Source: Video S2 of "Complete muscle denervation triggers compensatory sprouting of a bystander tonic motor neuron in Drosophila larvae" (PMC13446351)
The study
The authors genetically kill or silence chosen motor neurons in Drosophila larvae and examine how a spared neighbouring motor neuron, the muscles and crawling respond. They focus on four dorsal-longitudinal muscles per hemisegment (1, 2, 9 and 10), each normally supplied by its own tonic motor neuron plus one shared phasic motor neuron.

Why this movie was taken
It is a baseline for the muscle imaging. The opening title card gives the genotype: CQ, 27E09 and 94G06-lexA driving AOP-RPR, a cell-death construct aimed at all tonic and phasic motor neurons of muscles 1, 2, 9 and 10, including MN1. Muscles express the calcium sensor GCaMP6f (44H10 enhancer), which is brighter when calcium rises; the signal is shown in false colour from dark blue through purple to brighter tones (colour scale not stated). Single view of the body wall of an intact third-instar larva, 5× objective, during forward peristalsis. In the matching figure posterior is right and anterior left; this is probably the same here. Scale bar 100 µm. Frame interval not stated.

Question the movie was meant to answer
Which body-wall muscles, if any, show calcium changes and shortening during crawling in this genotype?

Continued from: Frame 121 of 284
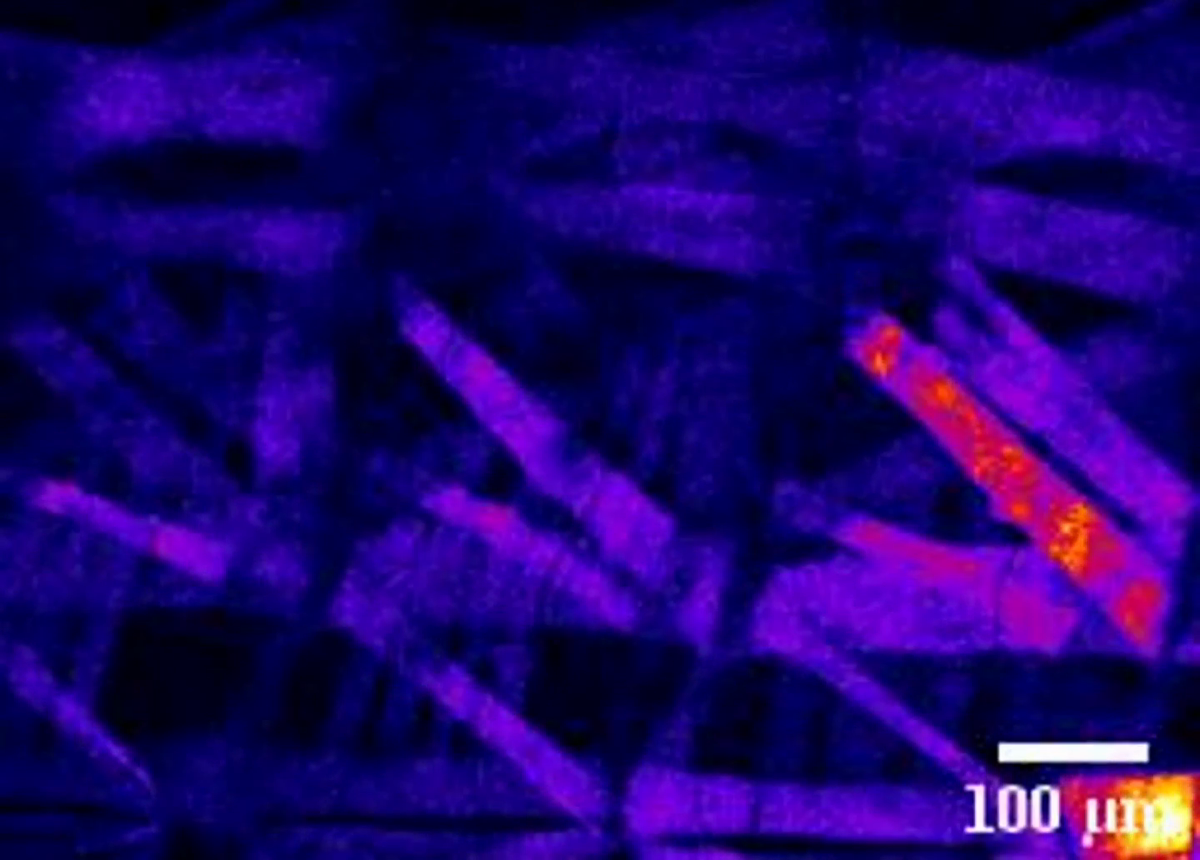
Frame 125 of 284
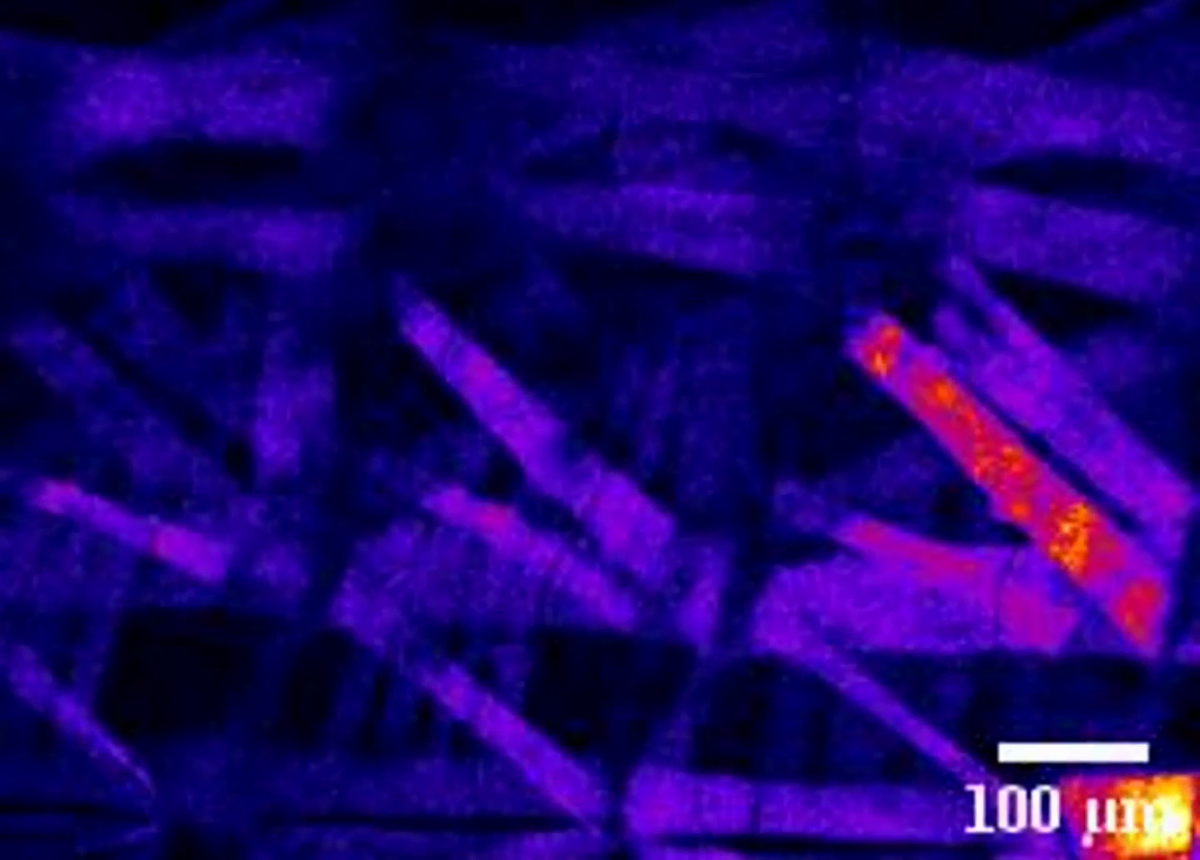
The muscles did not visibly change over this interval. The posterior oblique keeps its high, patchy GCaMP6f signal at the same length, its lateral neighbours hold their modest rise, and muscles 1, 2, 9 and 10 stay dim and unshortened. The speckle inside the fibres repeats again, so this is most likely the same recorded image shown over several movie frames, not a sustained calcium plateau or a stalled wave.

The dorsal group's continued dimness is therefore the same observation as before, not a second one, and the case for lost drive is no stronger. The large oblique beside the outlined segment has still not clearly been recruited, so its dorsal fibres remain untested. A fair test needs a later image in which that oblique gains calcium and shortens.

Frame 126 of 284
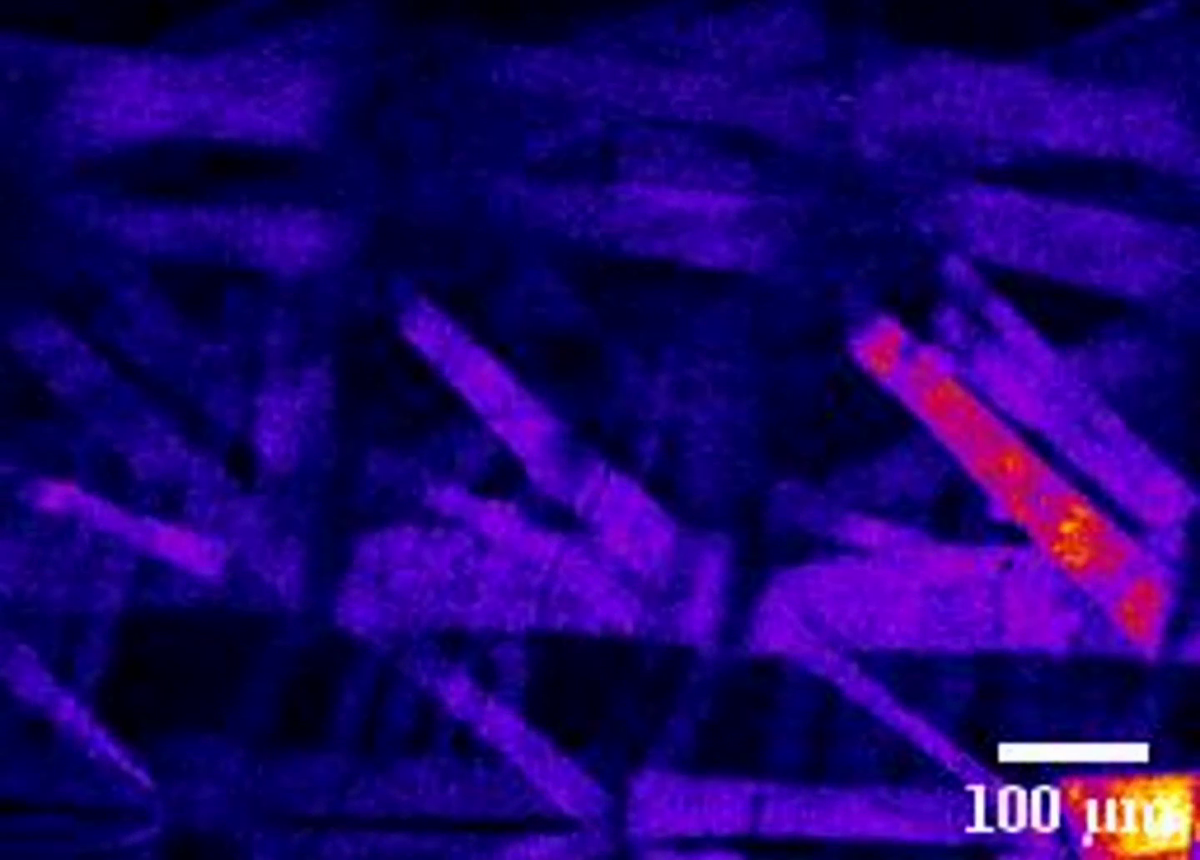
The broad lateral muscle group beside the outlined segment now gains GCaMP6f signal across its whole area, by roughly a fifth, though it stays well below its counterpart one segment posterior. This is a new recorded image, and it fits the forward wave reaching these fibres. The rise could also come partly from a small focus shift, because the narrow fibre along the group's dorsal edge dims at the same moment, here and in the posterior segment.

That matched dimming weakens my frame 121 reading of the narrow fibres' rise as ordered recruitment; it may have been a brief fluctuation or a depth effect. The brightest posterior oblique also loses some signal but stays well above its neighbours, so its calcium may be starting to fall. No fibre clearly shortens.

Muscles 1, 2, 9 and 10 remain dim and at the same length beside the brightening group. That modestly supports lost drive, but the large oblique in their own segment has barely changed, so the test is still incomplete.

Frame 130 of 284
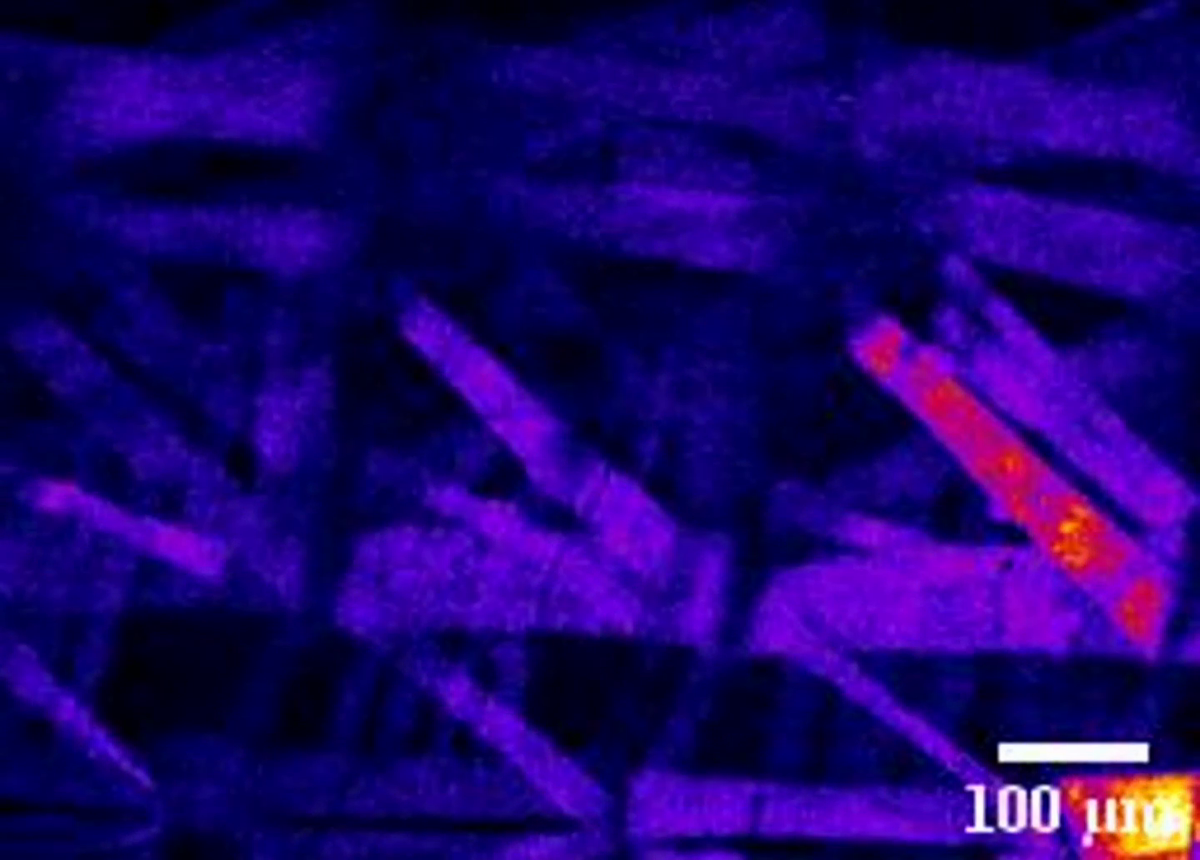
The muscles did not visibly change over this interval. The posterior oblique keeps its high, patchy GCaMP6f signal at the same length, the broad lateral group beside the outlined segment holds its recent rise, and muscles 1, 2, 9 and 10 stay dim and unshortened. The speckle within the fibres repeats once more, so this is almost certainly the same recorded image shown again, and not calcium held steady in the muscle.

The lateral group's rise therefore still rests on a single recorded image, and so does the posterior oblique's slight fall. Neither can yet be told apart from a small focus shift, and the dorsal group's dimness gains no independent support. A wave truly entering this segment should next raise calcium in its large oblique and then shorten it, while the posterior oblique declines.

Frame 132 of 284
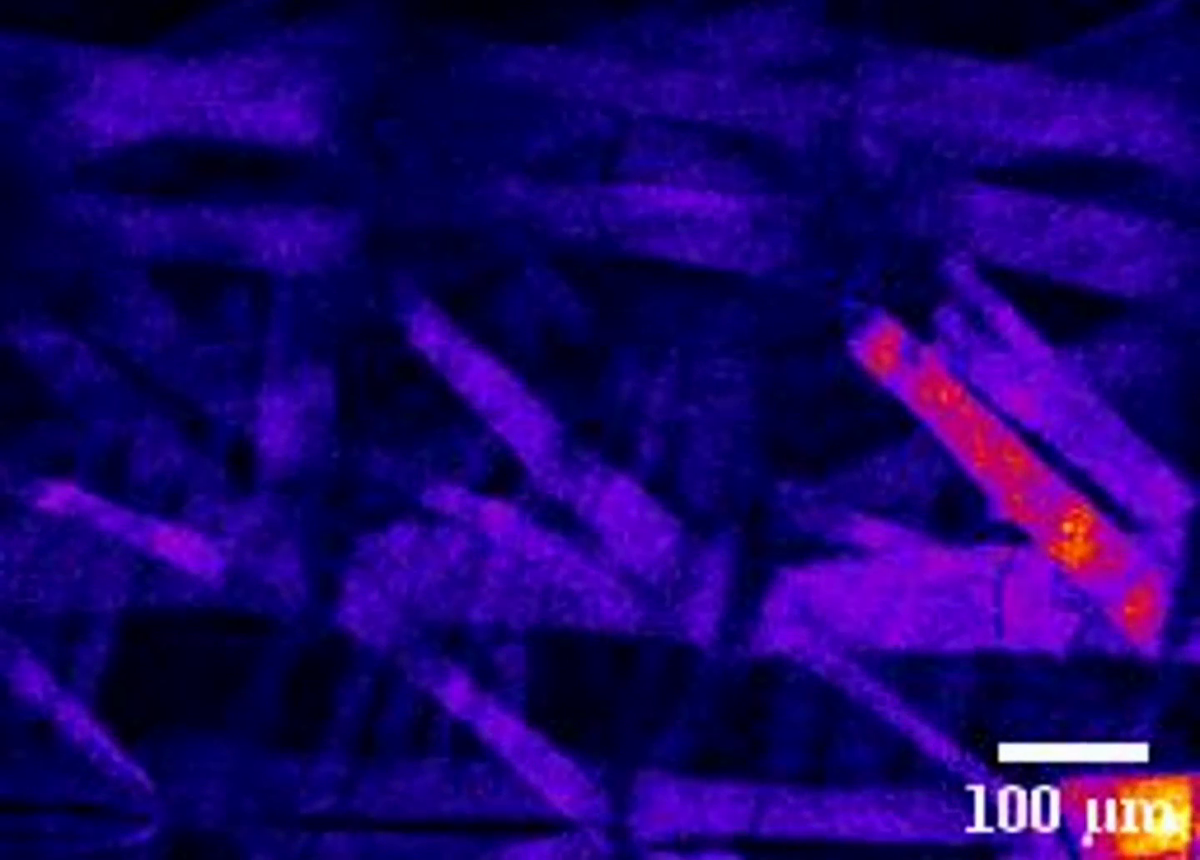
The forward wave has not taken hold in the outlined segment: its broad lateral muscle group loses the GCaMP6f signal it had just gained, and the dorsal half of its large oblique dims a little too. A motor burst arriving here should have driven calcium higher and then shortened these fibres, yet neither happens. So the rise I tentatively read at frame 126 as the wave's arrival was more likely a brief fluctuation or a small change in focus or fibre depth.

One segment posterior, the large oblique keeps its high, patchy signal and its length, and the broad group beside it stays raised. Drive is therefore probably still concentrated there and in the strongly active ventral fibre at the posterior edge. The slight fall in that oblique has not continued, so its calcium is not clearly declining.

Muscles 1, 2, 9 and 10 remain dim and unshortened, but with their own lateral neighbours unrecruited this cannot show lost drive. The dim dorsal fibres of the posterior segment, beside active obliques, remain the better hint.

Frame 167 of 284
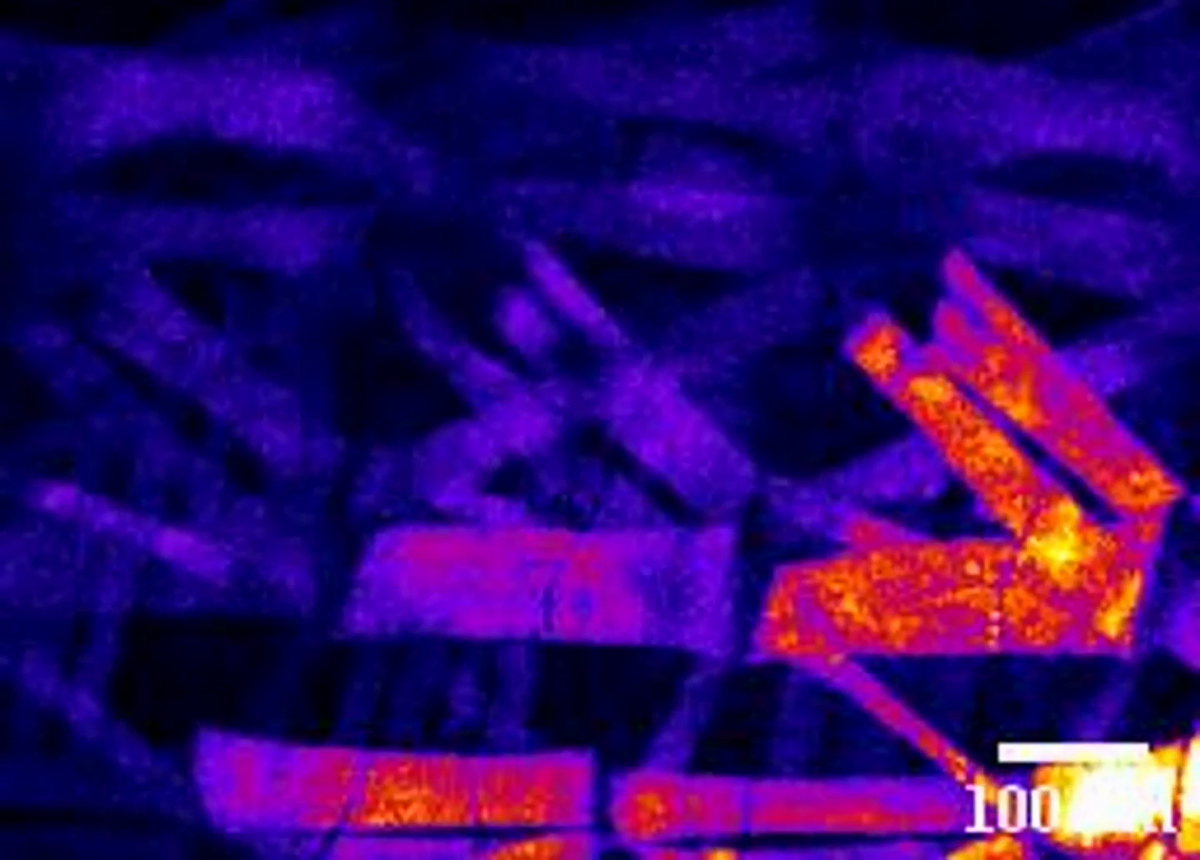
A forward wave now properly engages this larva: the posterior segment's lateral muscles become strongly active, and recruitment spreads one segment forward. Posterior GCaMP6f builds through the broad lateral group and the more dorsal oblique. The marked segment follows, more weakly in its lateral group and strongly in its ventral longitudinal fibre, which has already shortened by about a tenth; elsewhere calcium still leads force.

The large posterior oblique loses about half its signal, then regains more than it lost as the wave builds. The marked segment's large oblique, the narrow fibres and a thin ventral oblique dim in the same images, while the lateral group and ventral longitudinals brighten. So many fibres fading together across segments does not look like a burst ending in one muscle. A shift of the imaged depth away from the outer fibres, or a brief shared drop in drive before the wave, could cause it.

The posterior dorsal muscles stay dim beside these active neighbours, the best evidence yet for lost drive. Muscles 1, 2, 9 and 10 stay dim too, and in normal larvae 2 and 10 are recruited ahead of the lateral group and ventral longitudinals, 9 alongside them and 1 slightly later [PMC6994239]. Their silence is therefore already informative, with muscle 1 still to be tested.

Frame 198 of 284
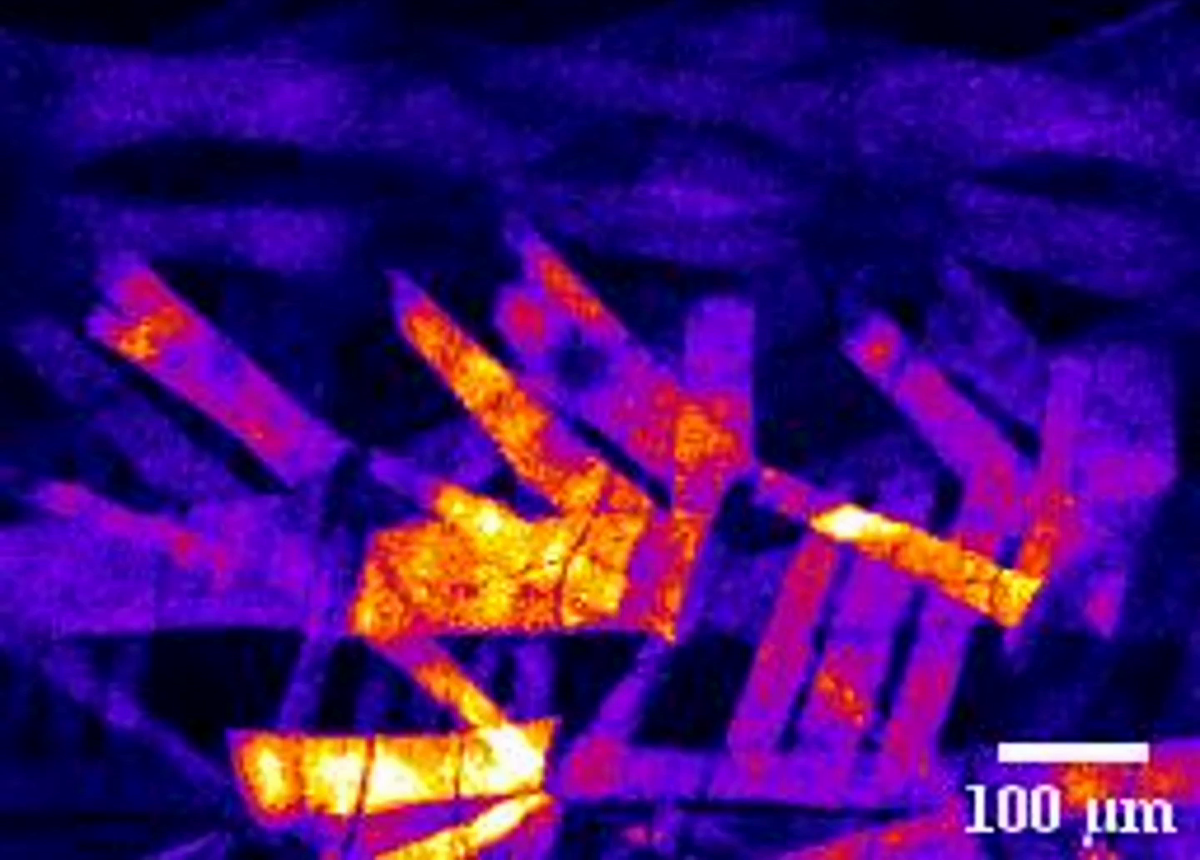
The forward wave now passes through both segments. Posterior GCaMP6f peaks and then falls in the obliques, the lateral group and the ventral longitudinal fibre, while the segment marked earlier takes over. There, calcium climbs through the obliques, the broad lateral group and the ventral longitudinal fibre; the ventral longitudinal shortens by about a fifth and the lateral group by roughly an eighth, so excitation has become force. An oblique in the next anterior segment is already rising.

Posterior transverse fibres light up only after the longitudinals, and a slanted fibre beside them stays bright as its neighbours fade. This fits the longitudinal-then-transverse recruitment known from other larval work [PMC6994239].

Muscles 1, 2, 9 and 10 neither brighten clearly nor visibly shorten beside these contracting neighbours. Their posterior counterparts stay dim through the whole local rise and fall, which covers the normal firing times of all four, including the later muscle 1. Loss of motor input is now the best explanation, although the movie does not show the neurons themselves.

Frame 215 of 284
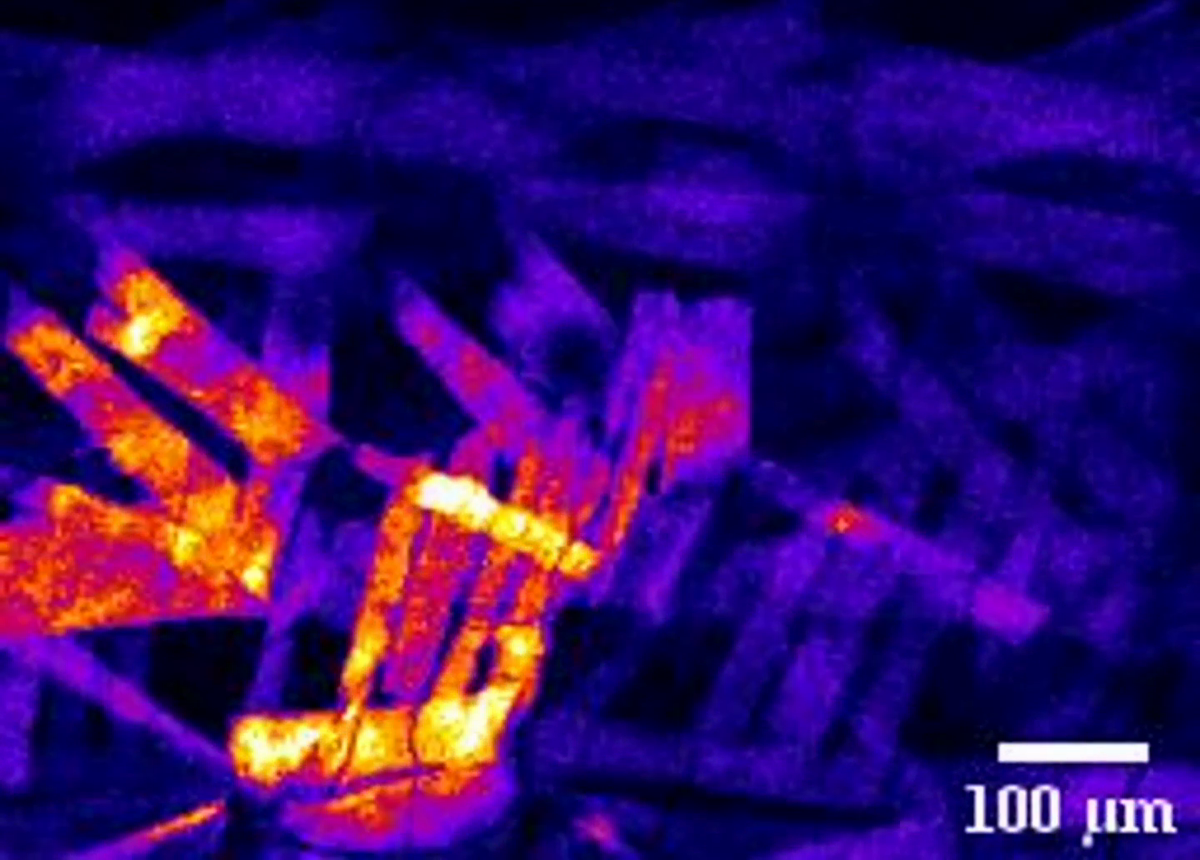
The wave moves on one segment, and the marked segment shifts from its longitudinal to its transverse muscles. The transverse fibres and the slanted fibre that crosses their dorsal ends gain strong GCaMP6f signal while the broad lateral group is still active. That group and the obliques then fade together, leaving the transverse and slanted fibres bright. This repeats the posterior segment's order, so it probably reflects a circuit-timed delay between motor neuron groups. The handover is incomplete, because the ventral longitudinal fibre stays bright and shortens by about a further eighth. The slanted fibre is only about 15% shorter than its fading posterior counterpart (roughly 170 against 200 µm), so it contracts less than the ventral longitudinal.

Anteriorly, the obliques and lateral group brighten as the posterior muscles return to low calcium. A dorsal strip touching those active obliques brightens slightly without shortening; light from its neighbours or a trace of residual drive could explain it.

Muscles 1, 2, 9 and 10 of the marked segment stay dim and unshortened through the rise and fall of their own segment's obliques. That completes the local test my earlier notes awaited and strongly supports absent motor drive, though neuron death itself remains unseen.

